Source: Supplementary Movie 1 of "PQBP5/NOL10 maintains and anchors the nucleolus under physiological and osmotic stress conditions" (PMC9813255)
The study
The authors examine PQBP5, a human protein found in the nucleolus and first identified by its binding to polyglutamine sequences, using atomic force microscopy (AFM), super-resolution and electron microscopy, knockdown, osmotic stress and droplet assays.

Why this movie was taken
It is part of the basic description of the protein itself. No cells are filmed. His-tagged full-length human PQBP5, made in E. coli and purified, was placed at about 3 nM on a mica surface, rinsed, and imaged in buffer (20 mM Tris-HCl, pH 7.5) by high-speed AFM in tapping mode. There is no fluorescent marker: the orange-on-black colour is a false-colour AFM signal, in which brighter normally means higher above the mica, though the paper gives no colour key. Single panel, 80 by 64 pixels, 295 frames. Frame interval and scale are not stated for this movie, and no clock or scale bar is visible in the frames supplied. The companion Movies 2 and 3 concern PQBP5 with RNA; this one is presented as the protein without RNA.

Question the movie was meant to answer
What shape does a single PQBP5 molecule have on the surface, and does any part of it change over time?

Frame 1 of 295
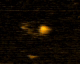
The system is one purified PQBP5/NOL10 molecule, or possibly a few, held on mica without RNA or any nucleolar partner. Its yeast relative, Enp2, works in the complex that processes the small ribosomal subunit RNA. From sequence and related structures, the N-terminal half of PQBP5 should fold into a compact WD40 β-propeller, a platform for binding partners, while much of the C-terminal half is charged, partly helical and probably flexible. A folded domain should keep its height and outline on mica. A disordered chain should lie low and be redrawn by thermal motion between scans, so repeated imaging tests which parts of the protein are stable.

At the start, the protein shows a tall, compact body, consistent with a folded domain. To one side lies a much lower, broken and bent trace, ending in a slightly higher patch. This is probably a flexible segment moving while the tip scans it, which would explain its ragged look, but its connection to the body is too faint to establish. It could instead be a separate molecule or fragment, as the small isolated particle farther off may be. One frame cannot show motion, and tip broadening makes the body look wider than it is.

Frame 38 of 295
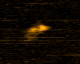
PQBP5 now behaves as one molecule with two mechanically different parts: an anchored folded body and a flexible segment tethered to it. The body stays in place, while the fainter segment reaches out to a rounded patch by a thin link (frame 7), swings by roughly 65° (13), stretches straight out to the edge of the scanned area (16), gathers against the body (17–19), then extends again (26, 32). By frame 38 it curves to another side, with a higher lobe close to the body. Its repeated return to the same body makes the separate-molecule reading from frame 1 much less likely.

With no RNA, partner or energy source, thermal motion probably drives this. The scanning tip could help, although for another protein with a disordered chain, PQBP-1, tests at several scan rates found no tip effect (PMC9776203). The body is plausibly the β-propeller and the segment the C-terminal half, though nothing here labels either end. The distal patch does not keep its shape, so it may be a transient compaction or a small, mobile helical element. The body's smaller outline at frame 38 could be tilting or a scan effect. The isolated particles come and go, as expected for weakly adsorbed material.

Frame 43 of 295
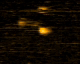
PQBP5 opens its flexible segment out from the folded body, and thermal motion, possibly with some push from the tip, is enough to explain it. The lobe held near the body at frame 38 stretches into a streak (39), then the segment swings round the anchored body, reaching farthest at frame 41 before drawing back partway by 43. Such large changes between successive scans suggest that the segment holds the mica only weakly and has no preferred fold.

The body regains its height and compact outline by frame 40 and keeps them, so its smaller form at 38 was reversible, favouring tilting or a scan effect over unfolding. Its slight shift could be sliding or drift. The distal patch flattens into a thin trace at 42, then a rounded lump returns at 43. That fits a compaction that forms and dissolves, or a small folded element intermittently caught by the tip. A particle entering at 42 and lying nearer at 43 shows no contact with PQBP5, so is probably separate, loosely adsorbed material.

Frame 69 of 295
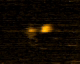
PQBP5's flexible segment sweeps round to the opposite side of the folded body, makes one of its longest and straightest extensions, and then packs against the body for several scans. After frame 43 it draws in to a ragged fringe (47), a thin broken trace appears on a new side (52), and at 55 a straight, thin chain runs to the edge of the scanned area, nearly five body widths away. By 56 it has shortened to a bent link ending in a raised lump. Reaching such different directions argues for weak, short-lived mica contacts and a flexible attachment, as expected of a disordered chain jostled by heat and perhaps the tip.

From 57 to 63 almost nothing extends beyond the body, which looks larger and lobed for most of this time. The segment is probably packed against or over it, though tilting could contribute. A compact body is back by 66 as a short arm emerges on the original side, spreading at 67 and ending in a raised lump by 68. The lump with a low tail beside the body at 69 is therefore probably the segment re-extended. Loose material lay on that side at 65–66, so debris is not excluded. The second low patch at 52 leaves open another flexible tail or a stray fragment.

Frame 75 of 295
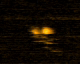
PQBP5 settles for several scans into a two-lobed form, then appears to loosen its flexible side again while the folded body stays anchored. The lump beside the body at frame 69 loses its low tail by 70, is broad and ragged at 71, and becomes rounder and taller at 72–73. It then draws closer to the body by 75. Its persistence, and a faint bridge in several scans, favour the segment over passing debris, but a second adsorbed molecule cannot be excluded. The flexible half can probably collapse on itself into a loose globule, perhaps through attraction between its charged stretches or around a helical element, and this state outlasts most of its earlier shapes.

At 75, low broken streaks run from the lump past the body, as expected if part of the chain is released and moves between scan lines. Both lobes end abruptly at the same scan line, so the tip may have disturbed them. Loose material is another possibility.

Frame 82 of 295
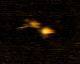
PQBP5's flexible side holds its collapsed form briefly, then loosens and reopens while the folded body stays anchored. The low streaks of frame 75 are gone by 77, where two neat lobes remain, and a fragment lay farther off on that side at 76, so passing debris now looks at least as likely as released chain.

From 79 the smaller lobe pivots around the body, becomes ragged at 80, and moves outward and loses height by 81. At 82 it is a flattened patch with a thin tail pointing away from the body. That sequence suggests a loose globule unravelling gradually under thermal motion, perhaps with tip force, rather than a stably folded second domain. The faint bridge at 79 and 81 supports one tethered molecule.

A low patch on the body's opposite side at 79 and 82 may be a short second tail, but could be stray material.

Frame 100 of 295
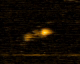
PQBP5's flexible segment changes from a compact lump beside the folded body into a long tether, sweeps to the other flank, swings back, and sweeps across again. The lump is still near the body at frame 85 and is round and tall at 86. Within one scan it is gone, and from 87 to 89 a thin, jagged link leads to a raised patch well away. By 91 the segment lies low and streaky in a new direction. It appears to reach farthest at 94, although loose material beside that end makes its identity less certain, then draws back through 97. At 98–99 it is a lump and then a smaller patch on the earlier flank, before a ragged patch returns on the other flank at 100.

Such variable reach fits a disordered chain that thermal motion repeatedly stretches and recoils, with the jagged link probably chain moving between scan lines. The quick return at 98 shows that neither flank holds it for long. The body barely changes, so this motion does not require the folded domain to unfold.

A higher patch ends the link at 87–89 and 100, and probably 94. This revives the idea of a small, partly structured distal element, which I played down at frame 82, although a re-forming compaction remains possible.

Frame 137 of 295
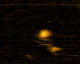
PQBP5's flexible segment keeps exploring the space around its anchored folded body, and no single shape wins. A bent link leads to a compact end lump at frame 106. By 112 the segment is a diffuse arc on the opposite flank, with a gap where its link should be, and at 119 it carries two raised spots. It then lies low and spread out at 125, breaks into scattered streaks at 131, and by 137 again ends in a lump beyond a jagged link, close to where it lay at 106.

The two spots at 119 and the lack of a clear lump at 125 weaken my case at frame 100 for one permanent distal element. Short compactions forming and dissolving along a disordered chain fit better, although a small helical piece moving too fast to trace could also vanish. The return near its earlier position may reflect a favoured mica contact, or chance. Through all this the body keeps its height and place, as a stable propeller should.

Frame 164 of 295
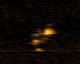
PQBP5's flexible segment cycles through extended and compact forms, mostly on one flank of the folded body, then swings away from it and packs in before the end of the interval. From the distal lump of frame 137 it passes through a curved chain with a tall end (139) to a low arc (141) and a long ragged trace (146). A raised lump stands far out at 150 and nearer at 151 on a thin link. The chain stretches again at 152–154, and by 155 a similar lump is back in almost the same place as at 151, now on a thicker link. A low patch with a thin streak remains by 159. The return to one spot may reflect a brief mica contact, or chance.

At 161–162 the segment leaves that flank, becoming a fairly continuous chain with a raised end at 162. It is spread closely around the body at 163. A disordered chain condensing and loosening under thermal motion, perhaps with tip force, explains these changes.

At 164 two raised spots appear, as at 119. They could be two compactions, or one moving chain caught twice; the outer spot lies on a disturbed scan line and could be a fragment.

The body keeps its height but shifts by about half its width by 164, by sliding or drift. Faint patches on its opposite side at 151, 159 and 164 could be a short second tail or stray material.

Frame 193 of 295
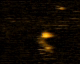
PQBP5's flexible segment gathers, extends and swings to a neighbouring flank, then returns as one of its clearest tethers yet, with the folded body still the pivot. From the two spots of frame 164 it draws into a low, ragged patch against the body (169), packs tightly at 170, and stretches into stacked streaks (174). A raised lump then lasts from 176 to 179 in several neighbouring positions. Its link is visible at 177–178 but gone at 179, so a missing link does not mean a separate particle. By 183 the segment fans out some 70° away, leaving its former side empty, so any mica contacts favouring that side are weak. It is back there as a flat patch at 188, and at 193 a nearly continuous curved chain joins the body to a raised spot.

The smooth curve suggests chain briefly held to mica, since a freely moving chain would appear broken. No raised spot stands out at 188, which again fits transient compaction better than a permanent distal element.

The body moves by under half its width between 192 and 193, by sliding or drift. The opposite-side patch is strong at 169, alongside the main segment, but unclear by 188–193, so a second tail remains possible, not established.

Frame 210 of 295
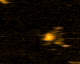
PQBP5's flexible segment runs through stretching, collapse and re-stretching, then switches flank, while the folded body remains the pivot. The curved chain of frame 193 straightens into a continuous tether by 196, condenses into a lobe against the body by 199, and spreads into a short arm and a low sheet at 201. By 204 it is a separate rounded lump with a low tail, and by 207 a long thin chain with a hooked end.

No raised lump stands out at 207, so compaction again looks reversible. The tail beyond the lump at 204 suggests that compaction can form within the chain, not only at its tip as my "distal element" wording implied, though a stray fragment could mimic a tail.

At 210 the segment is probably the broken streaks fanning round another flank, moving faster than the scan can trace; the brightest outer streak may be debris. The body is rounder and slightly displaced, probably by tilting, sliding or drift. A patch opposite the tether at 196 revives the possible second tail, but it is not evident at 204–207.

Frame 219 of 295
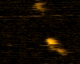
PQBP5's flexible segment goes from fast, poorly traced motion to a steadier tether on one flank of the folded body. The fan of streaks at frame 210 resolves by 211 into a thin arm with a raised end, close to where the bright outer streak lay, so I was probably wrong to suspect that streak of being debris. At 212 the arm is a long chain that curves round and back. At 213 the segment is a ragged fringe and thin trace, with a farther patch that may be loose material. From 215 it shows a lump in much the same place, while its link changes from faint to broad and diffuse (217), then to a nearly continuous chain at 219.

The end of the segment is probably compacted or briefly held by mica while the slack chain between still fluctuates thermally. A low extension past the lump at 219 again suggests compaction within the chain.

The body narrows, probably by tilting. It has now moved about two of its own widths from where it began, mostly since about frame 190. Gradual sliding on mica or instrument drift could do this, and no fixed landmark separates them. A faint patch opposite the tether at 216–217 is gone by 219, leaving a second tail unproven.

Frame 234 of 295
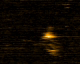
PQBP5's flexible segment swings across the folded body, packs against it, then reopens, and this time the body's outline changes too. The tether of frame 219 has drawn back to a ragged patch by 221 and lies as a low sheet on another flank at 224. It forms a lobe against the body at 227, frays along its outer edge at 229, and is a separate lump with low streaks by 231. At 234 a diffuse, broken link leads to a weak patch farther out, as expected of a chain moving faster than the scan.

The body is round and tall at 224 and 229, but at 231 only part of it stays high beside a lower rim, and at 234 it is narrower. Tilting, rocking on the mica or tip disturbance is likely, since a bright scan line crosses it at 234. Partial loosening of the fold cannot be excluded, so its constancy is less secure than my frame 137 note implied; recovery, as after frame 38, would argue against unfolding. The small patch opposite the segment at 234 could be a second tail or displaced body.

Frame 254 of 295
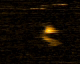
PQBP5's flexible segment makes another long extension, then stays packed against the folded body for many scans before it is released, while the body recovers the compact form it lost at frames 231–234. The body is still low at 235 but round again by 236. The segment is a low, bent loop at 237 and separate streaks at 241. At 242 it stretches almost to the edge of the scanned area, and by 244 it is shorter streaks again, as expected of chain moving between scan lines. It draws in at 245, and from 246 to 253 little more than a side lobe and a short tail leaves the body; at 251 almost everything lies within one two-lobed mass. At 254 it is out again: a faint, nearly continuous link curves from the body's edge and doubles back into a broad, low patch.

A packed state this long suggests that the chain can stick to itself or to the body, not merely pass by it. The flat patch at 254 fits release and spreading on mica, driven thermally and perhaps by the tip.

The body's recovery makes the partial unfolding I left open at 234 less likely, favouring tilting or scan disturbance. Its small shift by 254 could be sliding or drift. The opposite-side patch is gone at 237, with only faint wisps later, so a second tail stays unproven.

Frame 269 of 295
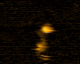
PQBP5's flexible segment repeatedly packs against the folded body and escapes it, ending in a long extension. The loop of frame 254 becomes a raised lump on a link at 255, draws in to a lobe touching the body at 257, loosens into low, broken patches at 259 and packs close again at 261. It fans into streaks beside the body at 264, and at 265 a thin link leads to a compact, tall lump. The segment is a jagged trace with a raised end spot by 267, and at 269 a faint link leads to a broad, uneven lump, with streaks farther out.

The lump at 269 lies near the reach of the earlier end spot, so chain may have been released beyond it, or the spot may have moved outward while a new compaction formed behind. Either supports compaction within a disordered chain, driven thermally and perhaps by the tip, although the outer streaks could be a fragment. The side patch at 261 recurs there from 260 to 262, and a thin arm points that way from the body at 263, so it is probably briefly extended chain.

The body looks lobed at 261 but compact again by 267, so packing or tilting explains it better than unfolding.

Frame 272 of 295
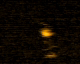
PQBP5 lets out more of its flexible segment, reaching about as far as its longest earlier extensions, while the folded body still holds the other end. The broad lump of frame 269 thins to a flat patch on a broken link at 270. By 271 a ragged, interrupted trace runs from the body to a raised spot at the limit of the scanned area, more than four body widths away. That is comparable with frames 41 and 55, and because the trace is cut off, as it was at 55, the full reach may be greater. At 272 the link is barely traceable and ends in a low, flattened patch, still far out.

Losing the lump as the reach increases suggests that compaction stores chain length, which thermal motion, perhaps with tip force, releases. The trace at 271 also favours chain over debris for the outer streaks at 269, although a loose fragment could still sit at the far end.

The body stays tall but looks lobed at 271 and has shifted toward the segment by 272, probably by tilting, sliding or drift. Faint streaks on its opposite side at 272 are too weak to establish a second tail.

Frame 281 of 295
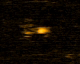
PQBP5's flexible segment recoils from one of its longest extensions and swings to a neighbouring flank of the folded body. At 273 a zigzag of broken pieces runs to the scan limit, and by 275 the segment is a bent, low patch much nearer the body. A disordered chain pulled out straight has few available shapes, so thermal motion favours such recoil once its mica contact is lost, perhaps with a push from the tip. The thickened stretches at 273 qualify my frame 272 idea: even at long reach, not all compaction need be released.

By 277 a thin, continuous tether ends in a raised patch. A lump sits in nearly the same place at 278–279 while its link is redrawn, suggesting a briefly held or compacted end with slack chain between. At 281 the lump gives way to streaks, probably chain moving between scan lines.

The body looks flattened but taller at 277 and rounder by 278, favouring tilting or scan disturbance over unfolding. The small patch beside it at 281 could be a second tail or debris.

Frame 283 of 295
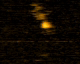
PQBP5 swings its flexible segment through a bent, arching state into another long extension, while the folded body stays compact but gives some ground on the mica. The streaks of frame 281 become, at 282, a broad arm that leaves another flank of the body and doubles back toward a raised spot on the segment's former side. By 283 that spot is gone, and the segment runs outward as a wide, ragged trace, thickest near the body. The far end was probably still held or compacted near its old place while the slack chain had already pivoted, then thermal motion, perhaps with tip force, released it. The link to the spot is incomplete, so a fragment is possible.

The body shifts stepwise toward the extended segment, by sliding or drift; the chain need not be pulling it. Low material lies opposite the segment in these scans. It could be a short second tail, but through the movie so far such patches turn up about as often on other sides of the body, so stray material or a scan effect beside the tall body explains it as well.

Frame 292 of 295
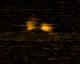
PQBP5's flexible segment keeps to one flank of the folded body through several scans, then swings aside and condenses within a single scan. The trace of frame 283 reaches farther at 284, almost to the edge of the scanned area, then shortens at 285, when its thickest part packs against the body, and stretches straight out at 286. It is broken at 287, but by 289 and 291 it forms a fairly continuous, slanted chain. At 292 it is a higher lump to the side of the body, with a faint bridge and a low fringe beyond.

Brief mica contacts probably held the chain's direction while its length fluctuated. Once these were lost, thermal motion could pivot and compact it, with possible tip help, since a streak crosses the lump. The fringe again suggests only partial compaction.

The body looks distorted at 285 but is compact again by 286, so scan disturbance and packing explain this better than unfolding. Separate low pieces far out on the side opposite the segment at 284 are probably debris, since nothing joins them to the body and they are gone by 286. The low material close to the body there fades after 285, leaving only weak wisps, so a second tail stays unproven.

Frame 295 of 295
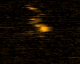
PQBP5 ends the movie as it has behaved throughout, with its flexible segment letting out stored length while the folded body holds the other end. The lump of frame 292 loosens by 293 into a ragged, streaked column, draws into a short patch joined slantwise to the body at 294, then stretches by 295 into a broken zigzag with a brighter far end. A disordered chain driven thermally, perhaps with tip force, explains this. The far piece could be a fragment, but similar reach at frames 273 and 283 favours chain.

The body stays tall and compact; its brief point at 294 is probably tilting or a scan effect. Low wisps beside it at 294–295 still do not establish a second tail.

Overall, the movie supports a stable folded core with one highly mobile extension. Such a chain could help PQBP5 reach nucleolar partners, but none are present here, and neither end is labelled.

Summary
PQBP5 behaves on mica as a two-part molecule: a tall, compact body and a low, flexible segment tethered to it. The body is probably the N-terminal WD40 β-propeller (its yeast relative Enp2 has one, PMC9160021) and the segment the disordered C-terminal half, driven mainly by thermal motion. The segment extends, swings and gathers beside the same body throughout. Its longest reaches are four to five body widths, at frames 41, 55 and 271, the last two cut off by the scan edge. It packs close to the body for runs of scans (57–63, 197–202, 225–228, 246–253) and forms a lasting side lobe at 69–86. Its length is largely forgotten within about five scans, but its direction persists longer and drifts from flank to flank. The body is not fixed: it moves about two of its own widths by frame 219 and most of the way back by the end, by sliding or instrument drift. Its outline changes briefly (38, 231–235) but recovers, so lasting unfolding is unlikely. Frame interval is not stated, so rates per second are unknown.

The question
The movie answers the question partly. A single PQBP5 molecule appears as one compact globular body with one long, flexible extension, which changes continually while the body largely keeps its form. Frames 193, 219 and 254 show the tether most continuously; 55, 82, 210 and 271 show how widely its direction and length vary. Repeated return to one body supports a single tethered molecule, although some outer pieces could be debris. The companion movies with RNA show a similar body and ragged extension, so the form is not peculiar to this particle. There the RNA is redrawn as a steady thin strand, so the segment's raggedness is probably real motion. The movie cannot give dimensions, say which end is flexible or fully exclude tip effects, although tests on PQBP-1 found none (PMC9776203). It gives no good evidence for a second tail: low patches opposite the segment (82, 169, 282–283) are no commoner than patches on other sides.

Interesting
First, the segment repeatedly forms raised lumps, sometimes with chain beyond them (204, 219), and the lump flattens as reach grows (269–271). Transient compaction may store chain length, perhaps through charge attraction or a short helix. In a measles virus disordered protein a small globule appears mid-chain, probably at a helix (PMC9776203). I am moderately sure. Varying salt, charge-altering mutations and single-molecule FRET would test it.

Second, a lump can stay in place while its link is redrawn (215–219, 278–279), suggesting a sticky or compacted region that might also bind partners. My confidence is low to moderate, since mica contact could explain it. Changing surface chemistry, tip force and scan rate, and deleting sub-segments, would separate these.

Third, the segment does not explore all sides equally: its direction is still partly remembered after 20 scans, and one quarter of the surroundings holds it in only about 1 scan in 20. The adsorbed body may point the attachment one way and turn slowly. My confidence is low, because mica contacts or the scan direction could do the same. Rotating the scan direction and comparing many molecules would test it.

